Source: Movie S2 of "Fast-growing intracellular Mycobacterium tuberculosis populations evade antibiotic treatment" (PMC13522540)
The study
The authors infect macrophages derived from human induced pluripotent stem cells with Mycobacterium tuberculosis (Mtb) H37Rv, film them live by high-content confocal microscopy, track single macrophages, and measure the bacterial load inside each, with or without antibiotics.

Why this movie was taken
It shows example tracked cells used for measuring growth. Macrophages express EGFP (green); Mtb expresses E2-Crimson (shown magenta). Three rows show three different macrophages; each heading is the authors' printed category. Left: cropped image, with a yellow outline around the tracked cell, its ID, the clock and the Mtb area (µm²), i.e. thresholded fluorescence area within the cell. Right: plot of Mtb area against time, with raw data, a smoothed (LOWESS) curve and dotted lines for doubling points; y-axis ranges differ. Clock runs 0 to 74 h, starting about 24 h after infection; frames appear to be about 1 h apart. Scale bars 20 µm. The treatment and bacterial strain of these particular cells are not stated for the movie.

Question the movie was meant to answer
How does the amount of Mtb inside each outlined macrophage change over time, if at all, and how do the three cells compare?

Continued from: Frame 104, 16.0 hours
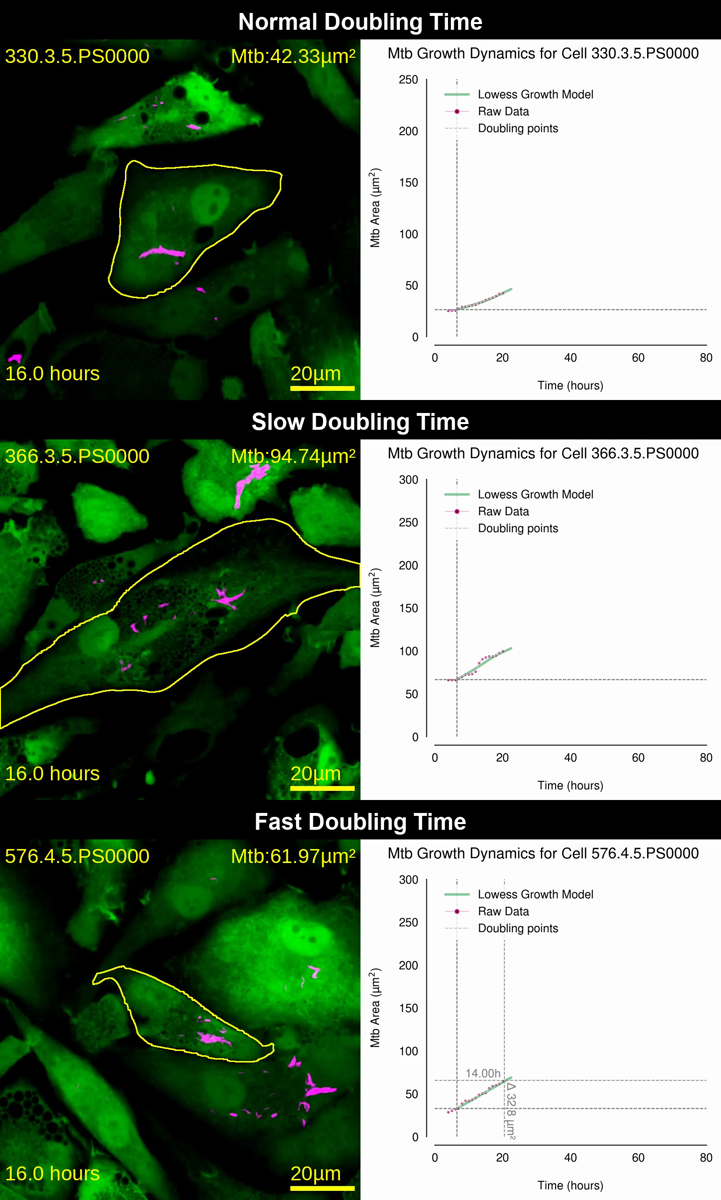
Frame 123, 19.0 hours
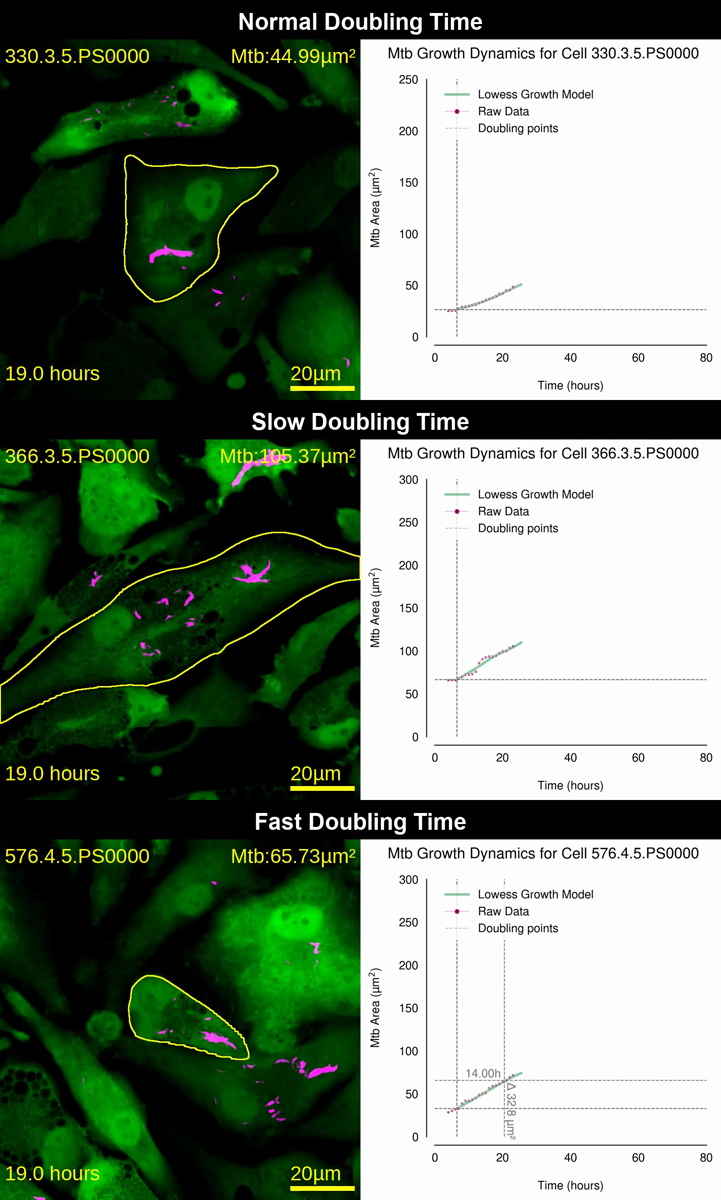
Mtb probably keeps accumulating in all three macrophages, but their current rates do not separate them. The first host's load falls from 42.3 to 39.6 µm² as its bundle thins and dims, then recovers to 45.0 µm² as the same bundle thickens again. That suggests altered detection rather than killing and regrowth, and confirms that the 16-hour jump was partly measurement. Its gain since the start fits doubling in about 22 hours.

The second host's load reaches 105 µm², which weakens my suggestion that slow growth was emerging. Part of the last step (97 to 105 µm²) is probably recovered signal, because several rods sharpen together among its vacuoles. Its pace since 12 hours is nearer 40 hours per doubling, against about 26 overall.

The third host retracts its process and becomes a compact oval, its bacilli gathered mainly in one cluster. Its load wavers and ends at 65.7 µm², only 6% up in three hours, so its lead still rests mostly on its early rise.

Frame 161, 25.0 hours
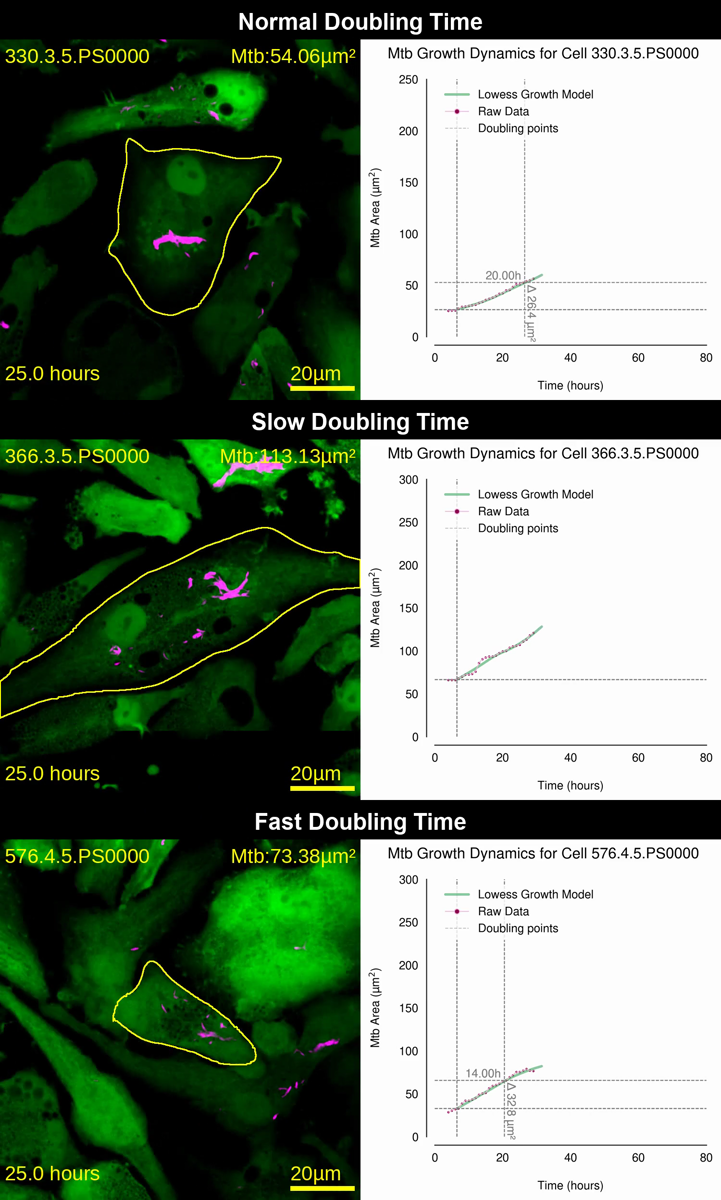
Mtb is expanding most consistently in the first macrophage, whose load now passes its marked doubling, an estimated 20-hour interval on the smoothed curve. Its printed load rises throughout, from 45 to 54 µm², while the bundle stays inside a living, spreading host. Over these six hours that fits doubling in about 23 hours, so its growth shows no sign of restraint.

The third host, despite its category, currently gains more slowly. Its load reaches 79 µm² at 23 hours but wavers back to 73 µm², a net pace near 38 hours per doubling. It holds one main cluster with short rods around it; these look thin and sparse at 25 hours, but the cords of an infected neighbour thin in the same frame, so shared loss of focus explains the final dip better than the bacilli breaking up or dying.

The second host's load dips to 100 µm² and ends at 113 µm², with doubling still unmarked. Its bacilli dim with the nucleus at 24 hours and return together, again favouring focus over killing. Its pace is now nearer 60 hours per doubling, so slow growth is better supported, though these scattered readings make that rate uncertain.

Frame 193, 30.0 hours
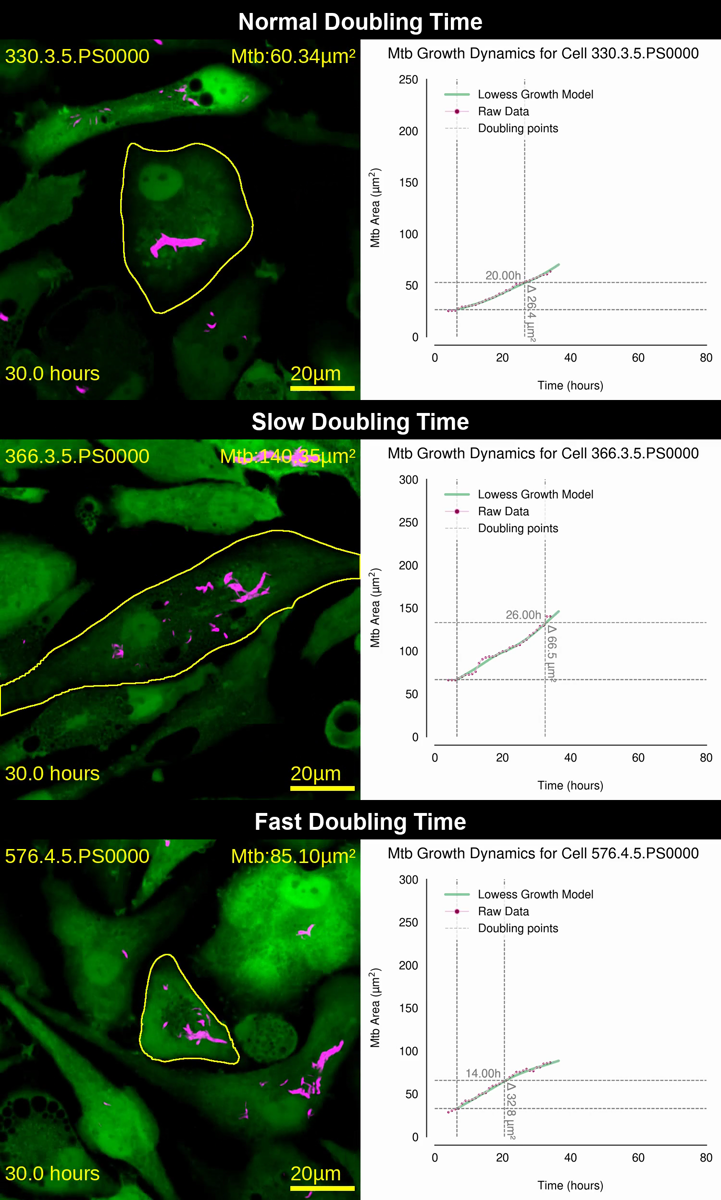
Mtb has now doubled in all three macrophages, each still EGFP-filled and changing shape. The second host's plot now marks a 26-hour doubling (+66.5 µm²). Its load zigzags between 113 and 129 µm² before reaching 140 µm², while one branched cluster and scattered rods persist around its nucleus and vacuoles. The net pace, near 16 hours per doubling, is inflated by the last step, 13% in an hour, which probably reflects bacilli becoming easier to detect. The 60-hour pace I called better supported was therefore too slow: growth since 12 hours fits about 31 hours.

The first host withdraws its pointed corners as its single bundle thickens. Its load climbs at every step from 54 to 60 µm², but at about 31 hours per doubling, slower than before. Stacking bacilli could hide growth, so restraint is not established.

The third host shortens into a triangle. Its load rises to 81, falls to 76 and reaches 85 µm² as scattered rods gather into a brighter cluster, so bacterial rearrangement probably explains the swings. Its pace since 19 hours is near 30 hours, so its "fast" category still rests on early growth.

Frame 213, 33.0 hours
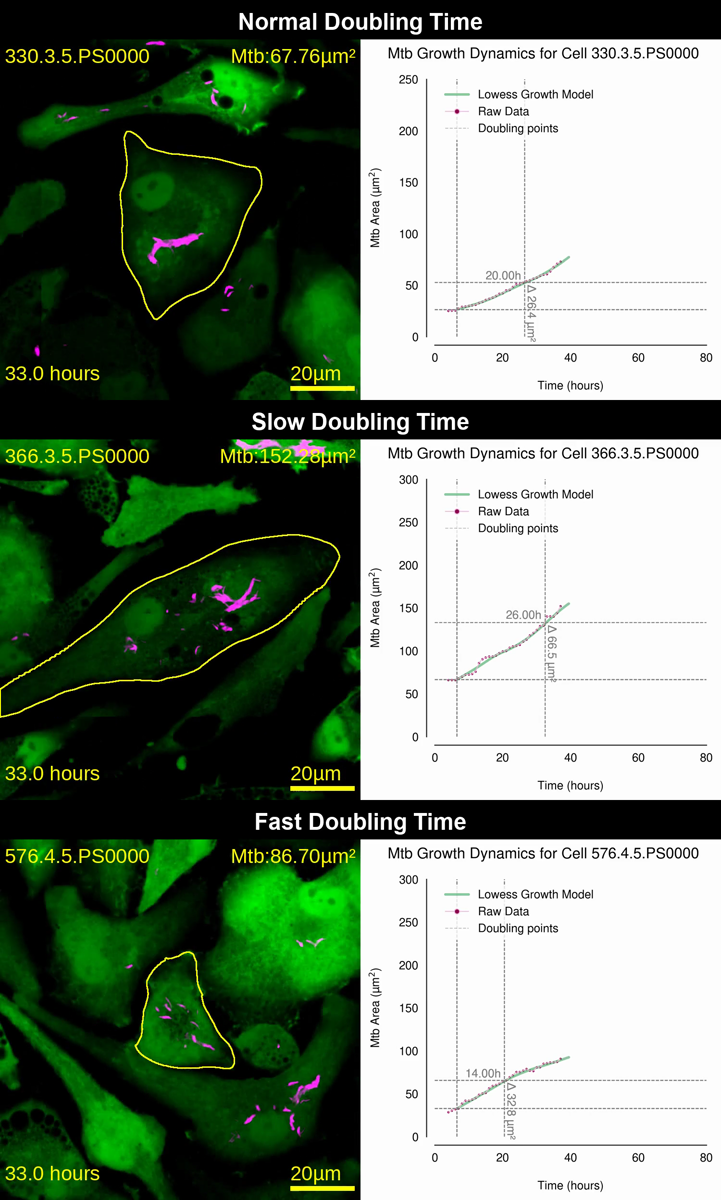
Bacterial accumulation now looks weakest in the macrophage labelled "fast". The third host's load edges only from 85 to 87 µm². Its cluster looks reduced to thin, scattered rods at 33 hours, but an infected neighbour's cords thin in the same frame, so a shared change of focus is likelier than the cluster dispersing, and a plateau is not proof of restraint. Its pace since 19 hours is about 35 hours per doubling.

The first host stretches its corners again around a single branching bundle. Its load rises at every step from 60 to 68 µm², restoring a pace since 25 hours near 24 hours per doubling, so the slowdown I noted at 30 hours was transient.

The second host draws in one long pole, but its bacilli stay in the cell body. Its load falls to 129 µm² as they dim, then recovers to 152 µm². At 31 hours an image seam crosses its nucleus: the part on the branched cluster's side is dark, while the rest of the nucleus stays bright. The dimming was therefore mostly in how that part of the cell was captured. The same clusters return, which argues against killing, and growth since 12 hours remains near 30 hours per doubling.

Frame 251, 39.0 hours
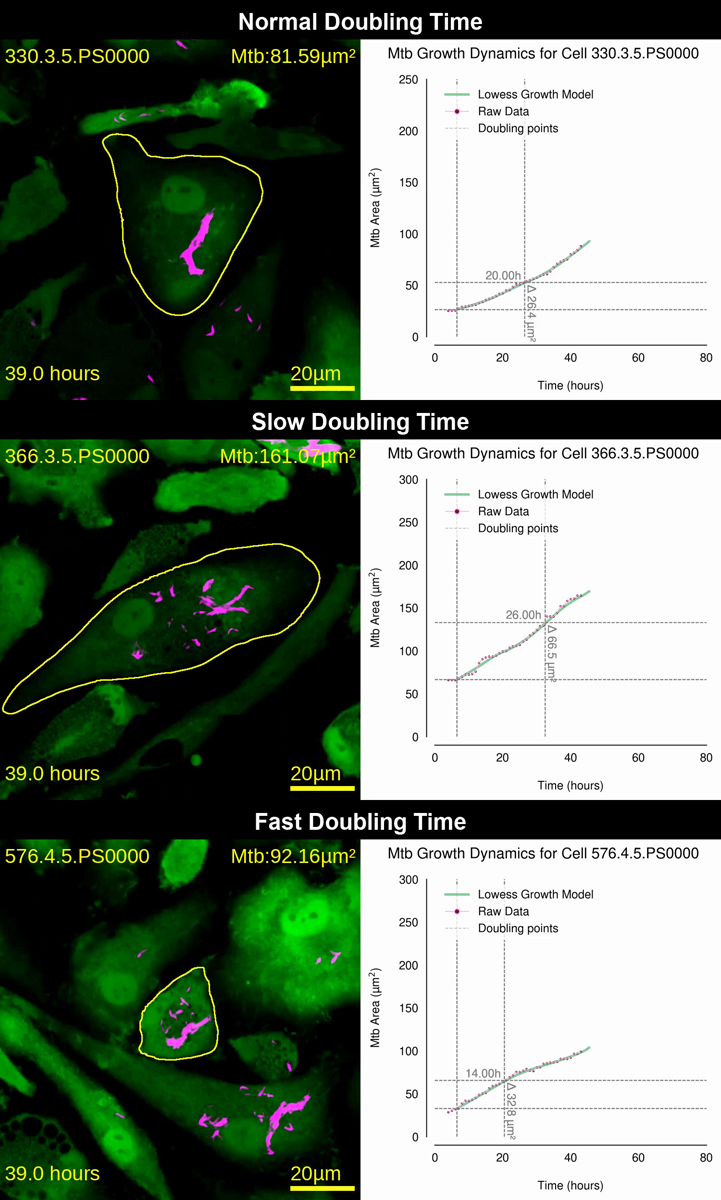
Mtb now accumulates clearly faster in the first macrophage than in the other two. Its load rises at every step, from 68 to 82 µm², near 22 hours per doubling. The single bundle lengthens, thickens and turns within the spread host, which draws out one corner. This is what division without separation would produce; in other work, Mtb forms similar intracellular cords in macrophages (PMC10642369). Beside it, the long, strongly EGFP-filled neighbour that also carries bacilli shrivels abruptly at 39 hours, probably dying, while the more heavily loaded tracked host stays spread.

The second host's load falls to 139 µm² as its branched cluster thins and its rods dim, then recovers to 161 µm² as the same group reappears among the vacuoles. A seam across the nucleus at 34 hours leaves the cluster's side darker, so altered detection again explains this better than killing. The net gain is only 6%. Its pace since 12 hours lengthens to about 35 hours, so the "slow" category is becoming more credible.

The third host's thick cluster is back by 34–35 hours and branches as the cell contracts into a compact oval. After a brief reading of 101 µm², its load ends at 92 µm², also up just 6%. Its pace since 19 hours is near 40 hours per doubling, though overlap in the crowded cell may hide some growth.

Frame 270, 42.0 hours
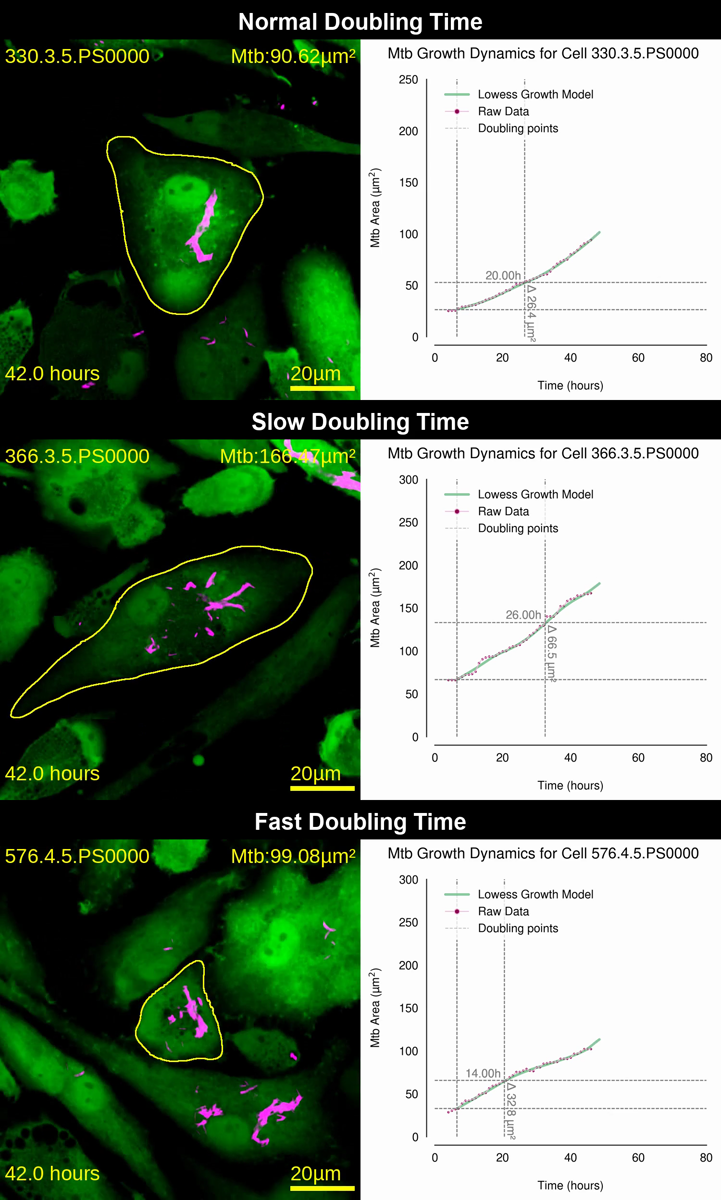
Mtb keeps multiplying fastest in the first macrophage, even as an infected neighbour disintegrates beside it. That neighbour, already shrivelled, is reduced to fragments by 40 hours, and a few bacilli lie among the debris at 41–42 hours, available to other cells. The first host's load rises at every step, from 82 to 91 µm², near 20 hours per doubling, while it barely changes shape and its forked bundle stays beside the nucleus. With growth this even, uptake of the freed bacilli is not needed to explain it. EGFP dims in this host and its neighbours at 40 hours, then brightens to about twice its earlier level and reveals small perinuclear puncta. Because the whole neighbourhood changes together, a shift in focus or exposure probably explains it better than a host response.

The second host draws in its narrow pole slightly, leaving its bacilli in the cell body. Its load creeps from 161 to 166 µm², extending its pace since 12 hours to about 36 hours per doubling and further supporting "slow".

The third host grows pointed, then triangular. Its load climbs to 104 and settles at 99 µm², although its rods and a neighbour's cords both look thin at 40 hours before a thick cluster returns, so visible rods and measured load again disagree. Its pace since 19 hours remains near 39 hours, scarcely different from the "slow" host's.

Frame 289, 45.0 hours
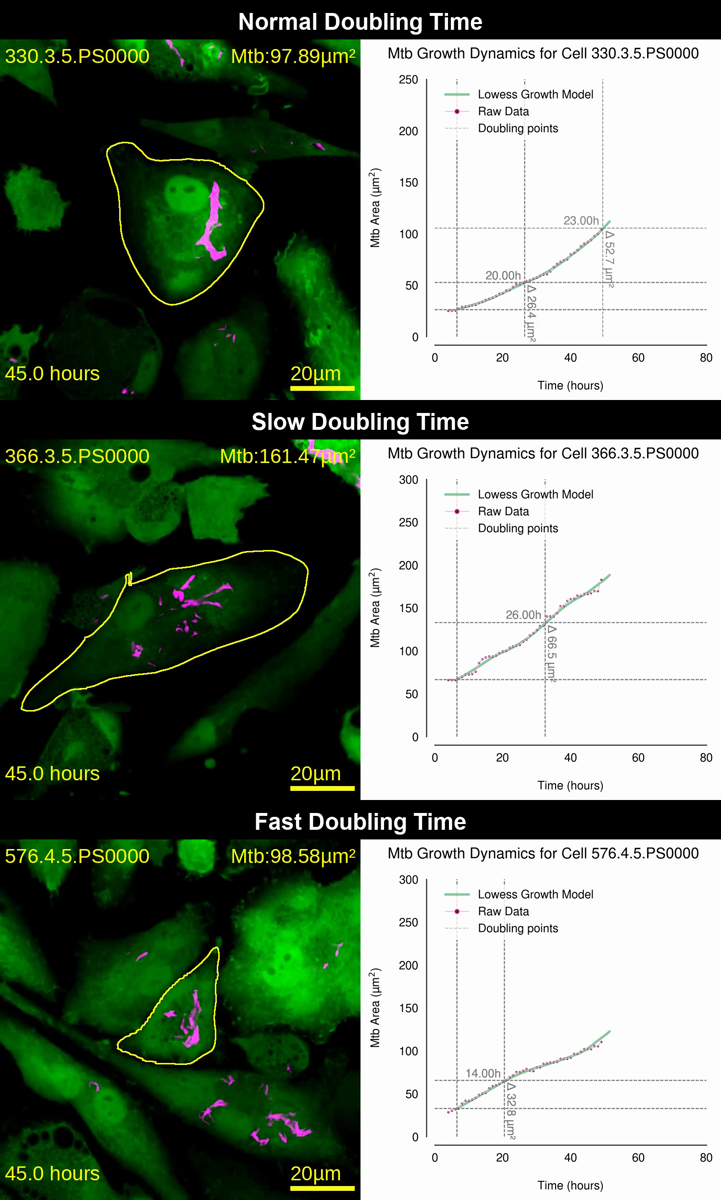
Mtb in the first macrophage is still growing almost exponentially, and nothing suggests the host has slowed it. Its load rises at every step, from 91 to 98 µm², near 27 hours per doubling. The plot now marks a second doubling of 23 hours after the first of 20, although the printed load has not yet reached the roughly 105 µm² this requires, because the curve is drawn ahead of the clock. The forked bundle thickens beside the nucleus without shedding rods, so daughter bacilli probably remain attached.

The second host shows no net gain. Its load jumps to 186 µm², then falls to 161 µm², its 39-hour value. The jump coincides with an outline that bulges to take in an adjoining cell, while the host's own visible bacilli do not increase, so tracking probably produced it. Its pace since 12 hours lengthens to about 42 hours per doubling.

The third host draws out a pointed corner while its load climbs to 106 and returns to 99 µm². Its cluster stretches into a longer, looser shape with its visible area little changed, which fits bacilli shifting or small measurement changes better than killing. Its pace since 19 hours is now near 44 hours per doubling, as slow as the "slow" host's.

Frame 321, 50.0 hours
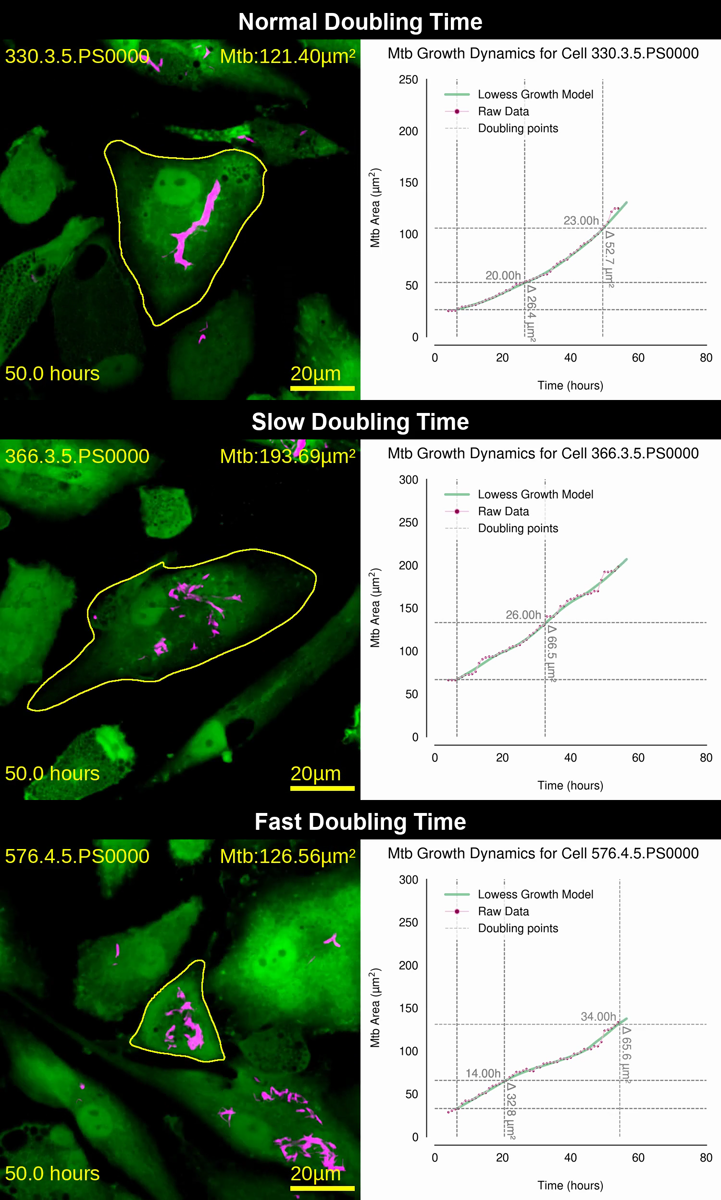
Mtb is still multiplying in all three living macrophages. The first host's load rises at every step from 98 to 121 µm², passing the 105 µm² second doubling by 48 hours. Up to 49 hours that is near 21 hours per doubling. The last 9% step exceeds division alone, yet the visible cord hardly enlarges; in that frame an infected neighbour, one end turning granular, comes up against the host's corner, which fills with small vacuoles. Signal from that contact may have been counted, and transfer of a few bacilli cannot be excluded.

The second host's load falls from 183 to 170 µm² at 47 hours, when a horizontal image seam erases much of its upper cluster, so this is not killing. It returns to 193–194 µm². The outline takes in a vacuolated neighbour from 48 hours, but few bacilli lie there. Growth since 12 hours is near 36 hours per doubling; my 42-hour estimate leaned on a low reading.

The third host becomes compact as its load climbs to 127 µm², including 12% in one hour while a neighbour's cords also brighten, suggesting improved detection. Its second marked doubling takes 34 hours after a 14-hour first, so "fast" describes only its early phase.

